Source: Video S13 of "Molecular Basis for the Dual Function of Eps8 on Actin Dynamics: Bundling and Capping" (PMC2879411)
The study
The authors ask which parts of Eps8 act on actin filament ends (capping) and which on filament sides (bundling), using purified proteins, electron microscopy, cultured cells and C. elegans. Point mutants were designed to disturb one activity or both.

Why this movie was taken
It is one of a set comparing Eps8 variants in a vesicle movement assay. Mouse embryo fibroblasts lacking eps8 were microinjected to express Myc-tagged PI(4,5) kinase (used to obtain PIP2-rich vesicles), lifeact-cherry and a GFP-tagged Eps8 variant, here the double mutant Δcap Δbund. Only lifeact-cherry, which labels filamentous actin, is shown (red); vesicle membrane and GFP are not shown. Single panel, spinning disk confocal, 100× objective. Across the set, frames were taken every 3.3 to 7.1 s for 5 min in total; the exact interval here is not given. The file has 121 frames, about 65 of them distinct. No clock or scale bar is visible in the frames supplied.

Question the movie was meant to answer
In a cell with this double mutant, do PIP2-rich vesicles move, and if so how and how fast?

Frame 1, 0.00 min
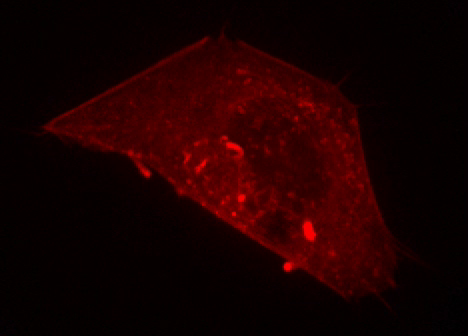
This fibroblast lacks its own Eps8 and instead carries a form meant to be impaired in both capping barbed ends and bundling filaments. Its excess PI(4,5) kinase should load vesicle membranes with PIP2. In other cells, PIP2 recruits and activates N-WASP, which turns on Arp2/3 to nucleate branched actin on the vesicle surface. Filaments growing against the membrane push the vesicle forward and leave a comet tail. Capping normally keeps those filaments short and growth focused at the surface, while crosslinking stiffens the tail, so the experiment asks whether propulsion survives when Eps8 can supply neither.

The cell already holds dense actin assemblies. Lifeact marks a thick, curved tail-like body beside the dim, probably nuclear region, short rods nearby, and a compact, very bright mass nearer the cell margin, along with many small puncta. The elongated ones look like comets, but vesicle membrane is unlabelled and a single frame cannot show movement. Two actin-rich structures also project beyond the margin, one finger-like and one round-tipped; they may be comets pushing out the plasma membrane, or ordinary protrusions. The cell is spread and under tension, with actin cables along its straight or inward-curved edges and thin fibres at its corners.

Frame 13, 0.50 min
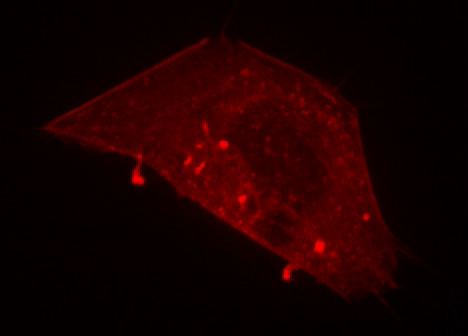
Actin is still propelling cargo in this cell despite the double mutation. The compact mass nearer the margin travels away from the nucleus by a little less than its starting length. Its leading end stays bright while the trailing actin thins and fades, leaving a dense spot. That is the comet pattern: new filaments assembling at the (unseen) vesicle surface while older ones disassemble behind.

The thick curved body by the nucleus also turns over within half a minute. Its far arm fades as the bright end shifts along the arc, then it resolves into a round spot and a separate slim rod. Whether one comet left its tail behind or two parted is unclear. The neighbouring short rods barely move, so motility is uneven.

The two marginal projections stay anchored at their bases while their bright tips swing, and one lengthens, shortens and bends. This favours comets trapped in membrane sleeves over ordinary filopodia, probably pushing against membrane tension and buckling. The cell outline itself holds still.

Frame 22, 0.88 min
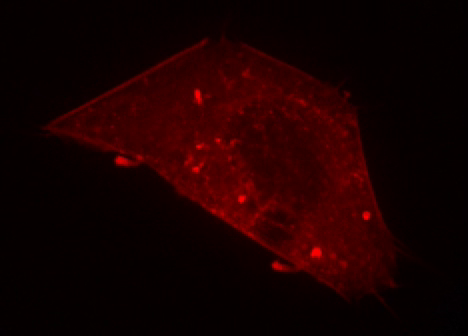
The slim rod beside the nucleus proves to be a running comet, so actin assembly still drives directed transport with this mutant. It runs into the cytoplasm for about twice its own length, with a thin tail behind a bright head, but it slows to about half its first pace, and its actin then looks shorter and thicker, as if a slower vesicle leaves less tail behind it. The round spot it parted from stays behind, stretches, dims and breaks into faint puncta, which fits a patch no longer being renewed and probably being severed and depolymerised, although a vesicle leaving the focal plane could look similar.

Other assemblies go nowhere. The paired short rods hold position, then one fades and the other shrinks to a dot. The compact mass, mobile earlier, now only creeps, yet stays bright, so actin persists there without much net propulsion. A small round spot on the far flank, absent at the start, gains actin without moving.

Both marginal projections fold back against the cell edge, then re-extend in new directions from nearly fixed bases. Such swings suggest flexible tails pushing inside membrane sleeves. Weak bundling could contribute, but this cell alone cannot show that.

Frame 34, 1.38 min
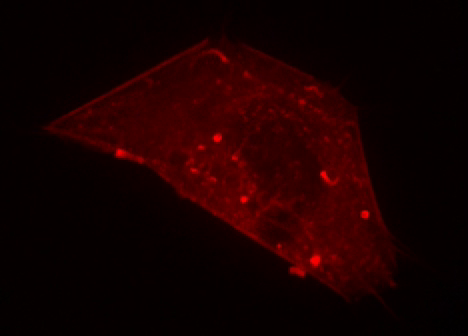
Actin keeps driving fast, steerable transport. The comet that had shortened speeds up again toward the cell margin, and its tail stretches several-fold. If filament lifetime is roughly constant, a faster vesicle should leave a longer tail. Near the cortical actin cable the comet curves around and heads back inward, its tail tracing the arc; the cortex may deflect it, or uneven filament growth may steer it.

On the far side of the nucleus, a small spot becomes a bright comet with a hooked tail, having turned sharply. A thin, wavy actin trail also appears over the nuclear region and then gives way to a spot with a faint straight tail, probably one small comet crossing it.

Nearby, a punctum brightens into a round, briefly ring-like body without moving. Actin may be enclosing a vesicle too evenly for net thrust. Other bright bodies also stay put, and the compact mass only creeps toward the margin.

Both marginal projections buckle, crumple and shorten against the edge, consistent with flexible tails yielding to membrane tension.

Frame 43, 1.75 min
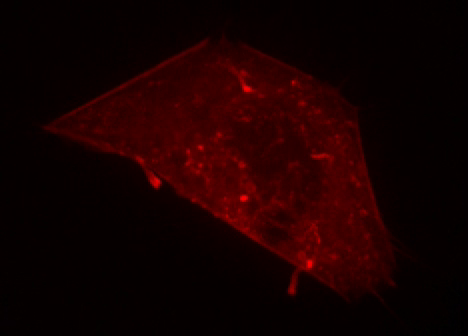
Actin assembly is being gained and lost vesicle by vesicle. The comet that turned at the cortex now runs inward toward the nucleus, covering about a tenth of the cell's length. Its old arc disappears while the head stays bright, so the tail is short-lived even with this mutant. The tail briefly looks ragged, probably as its network breaks up. The hooked comet beyond the nucleus reorients again, and a small curved trail appears and changes shape near the compact mass, probably left by another turning vesicle.

Two round, stationary bodies lose most of their actin, one within about 15 s and the other more gradually, while a third stays bright, which argues against bleaching. Nucleation may have stopped there while disassembly continued, though a vesicle leaving the focal plane would look similar. The compact mass has crept as far as the margin, where it now sits, narrower but still bright, beside the base of the second projection.

Both marginal projections re-extend after crumpling; one swings around its base to point nearly the opposite way. Their tips stay bright, fitting continued pushing at the tip by a bendable tail.

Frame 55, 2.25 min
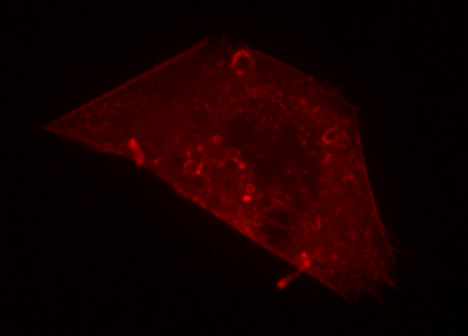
Actin-driven transport stays vigorous but poorly directed in this mutant cell. The comet heading inward slows and dims, its tail falling into short pieces. A curved rod then grows back toward the cortex from the same place and within seconds bends into an almost closed horseshoe beneath it. This is probably the same vesicle restarting in reverse, though a neighbour could have taken over. Such a tight turn suggests filament growth shifting to one side of the vesicle, perhaps with cortical deflection.

Beyond the nucleus the hooked comet disappears, while another actin body stretches into a wavy comet, follows the cell's flank and curls inward.

The left marginal projection kinks at its base, swells at its tip, then flips to lie across the cell edge. Its sleeve has folded over the cell, or its comet has re-entered the cytoplasm. The other one holds steady, then swings around its base at almost constant length, so push and membrane tension are probably near balance there.

Beside the nucleus, a bright spot and a small actin ring barely move. The ring fits a vesicle evenly coated with actin, without net thrust.

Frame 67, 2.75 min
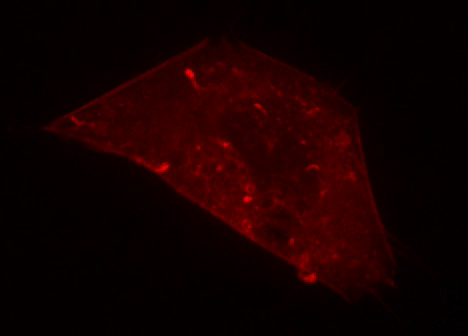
Actin keeps propelling several vesicles in this mutant cell, in runs that start, turn and stall independently. The comet in the horseshoe breaks out, runs along the cell with its tail still marking the curve, then bends toward the cortex. As its advance slows, the tail shortens behind a rounded head, supporting the earlier link between speed and tail length.

The comet on the far flank straightens into a long, thin streak pointing toward the nucleus. Short curved rods then appear over the nuclear region, probably the same vesicle crossing above or below it. Another small comet runs into the cell's pointed corner.

The left marginal projection contracts to a knot, then stretches just inside the edge, reaching about one projection length from its old base. It may still be a sleeve folded over the cell or a comet that re-entered the cytoplasm. The other swings, shortens and collapses against the edge, as if membrane tension overcame its push.

The bright spot and ring beside the nucleus stay put, so persistent actin alone does not ensure thrust. A round body at the nuclear edge that had lost its actin regains it and stretches slightly, which points to nucleation switching back on, though refocusing could look alike. The compact mass at the margin fades at last.

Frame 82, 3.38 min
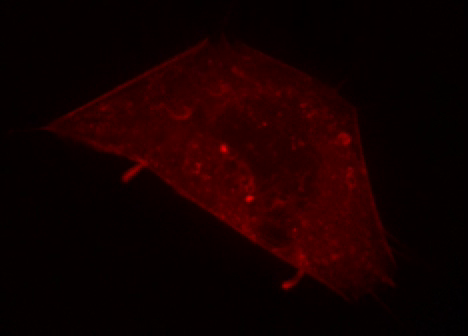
Actin keeps driving fast runs in this mutant cell, but the path keeps curling. The comet stalled near the cortex speeds up, its tail stretching into a long arc as it runs along the cortical cable, turns inward and curls again as a dimmer cup. The trailing arc stays roughly where it was laid, loses about half its actin every 7 to 8 s and is almost gone after some 20 s. Filaments therefore probably stay anchored in the cytoplasm while the vesicle advances, and disassemble quickly behind it.

A shorter comet leaves the far side of the nuclear region, shrinks to a spot and is lost, either stalling or leaving focus. The corner comet also fades. On the far flank, a ring-like actin body steadily brightens without travelling, as another vesicle might if coated evenly.

The left projection pushes out with a swollen tip, folds flat, then re-emerges as a straight rod from nearly the same base. This favours a folding sleeve over a comet re-entering the cytoplasm. The other projection also re-extends, then bends.

Beside the nucleus, one spot dims and rebrightens in place, suggesting renewed nucleation without thrust, or a focus change.

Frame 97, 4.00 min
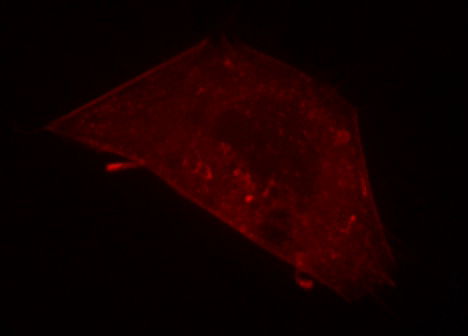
Actin-driven motility shifts from one vesicle to others while the cell outline holds. The long-running comet, now well inside the cortical cable, loses its cup shape, becomes a faint short rod and vanishes within about 15 s, so its vesicle has stalled or left focus. Meanwhile, actin spots on the far flank give way to curved comets, including a long arc, and end as a streak along the cortex and a bright-headed comet with a kinked tail. Their curved paths suggest that uneven growth still steers vesicles there. The ring-like body on that flank peaks and then begins to lose actin without having moved.

Beside the nucleus, one stationary spot gradually loses actin while its neighbour stays bright, so nucleation is probably controlled vesicle by vesicle. A short hooked rod also appears nearby, of unclear origin.

The left projection lengthens, swells at its tip, lies flat on the cell edge and swings out again from the same base, further supporting a folding sleeve. The other curls into a near-loop, straightens, then hooks the opposite way. Repeated bending in both directions fits a flexible tail buckling under membrane load.

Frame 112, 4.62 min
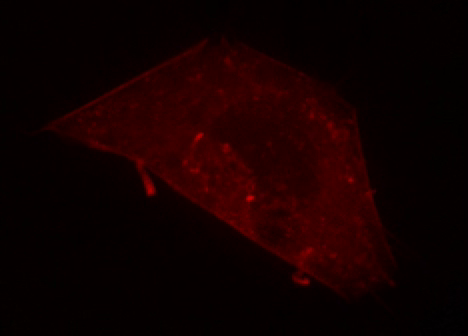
A new actin-driven run starts beside the nucleus, so propulsion continues late in the recording. The short hooked rod whose origin was unclear curls into a U, straightens, and then becomes a comet heading away from the nearby cell edge. It covers about 8% of the cell's length in some 22 s, well below the pace of the fastest earlier runs, with a bright head and a thin, curved tail. Growth probably shifted around the vesicle surface until one side dominated, turning a stalled vesicle into a moving one. The bright spot nearby stays put.

On the far flank, the kinked comet bends sharply and fades. A streak then meets the cortex, leaving a small nub at the edge; this may be the same vesicle pressing on the membrane, but continuity is uncertain. The ring-like body there also loses most of its remaining actin.

The left projection swings through a wide arc around its base, folds against the edge, then lifts off again, while its tip stays thick and bright. The other rounds up, straightens and hooks again, still consistent with flexible tails buckling in membrane sleeves.

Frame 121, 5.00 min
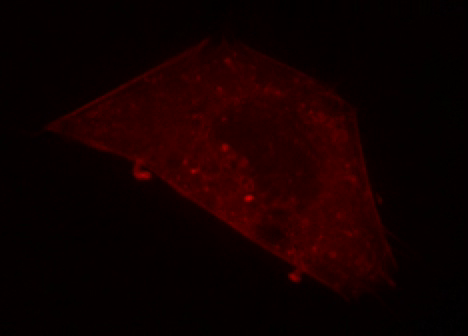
Actin propulsion stays intermittent to the end. The comet that started beside the nucleus advances a little further, its head kinks, and within about 15 s it fades to a thin trail and then disappears. Nucleation probably stopped, or the vesicle left focus. The stationary spots nearby keep their actin, and the one that had faded about a minute earlier brightens again in place, so general bleaching is unlikely to explain the loss. A short rod just inside the edge, near the second projection, also disappears.

The left projection swings and shortens while its tip swells, then bends sharply into a hook against the edge. The other uncurls briefly before collapsing to a knot. Both still fit flexible tails failing under membrane load. On the far flank, the nub extends into a thin, faint projection and ends as a small spot just outside the edge, supporting a comet pressing out the membrane.

Overall, comets in this double-mutant cell move in curling, unevenly sustained runs, the longest following a path of roughly 40% of the cell's length. Companion movies of cells with wild-type Eps8 or GFP alone also show sharply curling comets, so the curling need not come from the mutations.

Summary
PIP2-rich vesicles are thought to recruit N-WASP and Arp2/3, so that actin assembles on their surface, pushes them forward and leaves a tail that disassembles behind. This eps8-null fibroblast carrying the double mutant behaves consistently with that. At 0.00 min actin is concentrated in a curved tail by the nucleus, short rods, a compact mass and two marginal projections. By 0.50–0.88 min a slim comet runs outward from beside the nucleus. It turns beneath the cortex by 1.38 min and heads inward by 1.75 min. At 2.25 min a horseshoe, probably the same vesicle reversing, forms there, runs off along the cell, curls inward at 3.1–3.4 min and is lost by about 3.6 min. Other comets curl on the far flank, and one more starts beside the nucleus at about 4.4 min, then vanishes. Tail actin falls by about half every 7–8 s. Several round actin bodies stay nearly still, and some gain, lose or regain actin in place. The marginal projections swing, buckle and re-extend from nearly fixed bases, while the outline holds. Overall lifeact signal falls by about a third, probably mostly bleaching, so faint late comets may be missed.

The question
Partly answered. Actin comets, the likely signature of PIP2-rich vesicles, move in this cell. They follow curved paths, turn sharply (horseshoe, 2.25 min), and speed up, slow and stall, while other actin bodies barely move (the bright spot beside the nucleus, 2.25–5.00 min). The file holds 41 different images, one every 7–7.5 s, near the slow end of the stated range, so shorter events are missed. The two long comets advance about 1–8% of the cell's length per image; the late one covers about 8% in some 22 s. If the cell is 50–70 µm long, a guess, that is roughly 0.1–0.7 µm/s, with the late run near 0.2 µm/s. *Listeria* comets in other cells average about 0.28 µm/s (PMC3236215). Companion movies show moving comets with wild-type Eps8, each single mutant and GFP alone. The few followed in the wild-type and GFP cells covered similar distances per 7 s, if magnification is equal, so motility does not need Eps8. One cell per variant cannot show a difference in average speed, and vesicle membrane and GFP are not shown, so cargo and mutant expression are unconfirmed.

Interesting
1. The marginal projections bend in both directions while their tips stay bright (2.25, 4.00, 5.00 min). They may be comets trapped in membrane sleeves, buckling under tension. Similar bright-tipped, swinging projections appear in the wild-type and Δcap companion movies, so lost bundling is not needed to explain them. Moderately sure of buckling. Test: image membrane and vesicle markers, alter membrane tension, and compare bending across many cells per variant.

2. Some round or ring-like actin bodies persist without travelling (the ring and spot beside the nucleus, 2.25 min; the far-flank ring, about 2.6–4.3 min), and one at the nuclear edge repeatedly dims and rebrightens, while a stalled hooked rod becomes a comet (about 4.4 min). Actin may enclose a vesicle evenly until symmetry breaks, as actin shells do around coated beads (PMC2737101); tethering or focus changes are alternatives. Moderately sure. Test: image vesicle membrane, N-WASP and Arp2/3 together in three dimensions.

3. Comets repeatedly curl, some near the cortex but others well inside (1.38, 2.25, 3.38 min). Uneven growth around the vesicle could steer them, with cortical deflection adding to it. Comets loop just as tightly in the wild-type, Δcap and GFP movies, so curling looks like a general property of these vesicles rather than a sign of unregulated barbed ends. Curling is clear; its cause is uncertain. Test: measure path curvature against distance from the cortex, at matched frame intervals, in many cells of each variant.

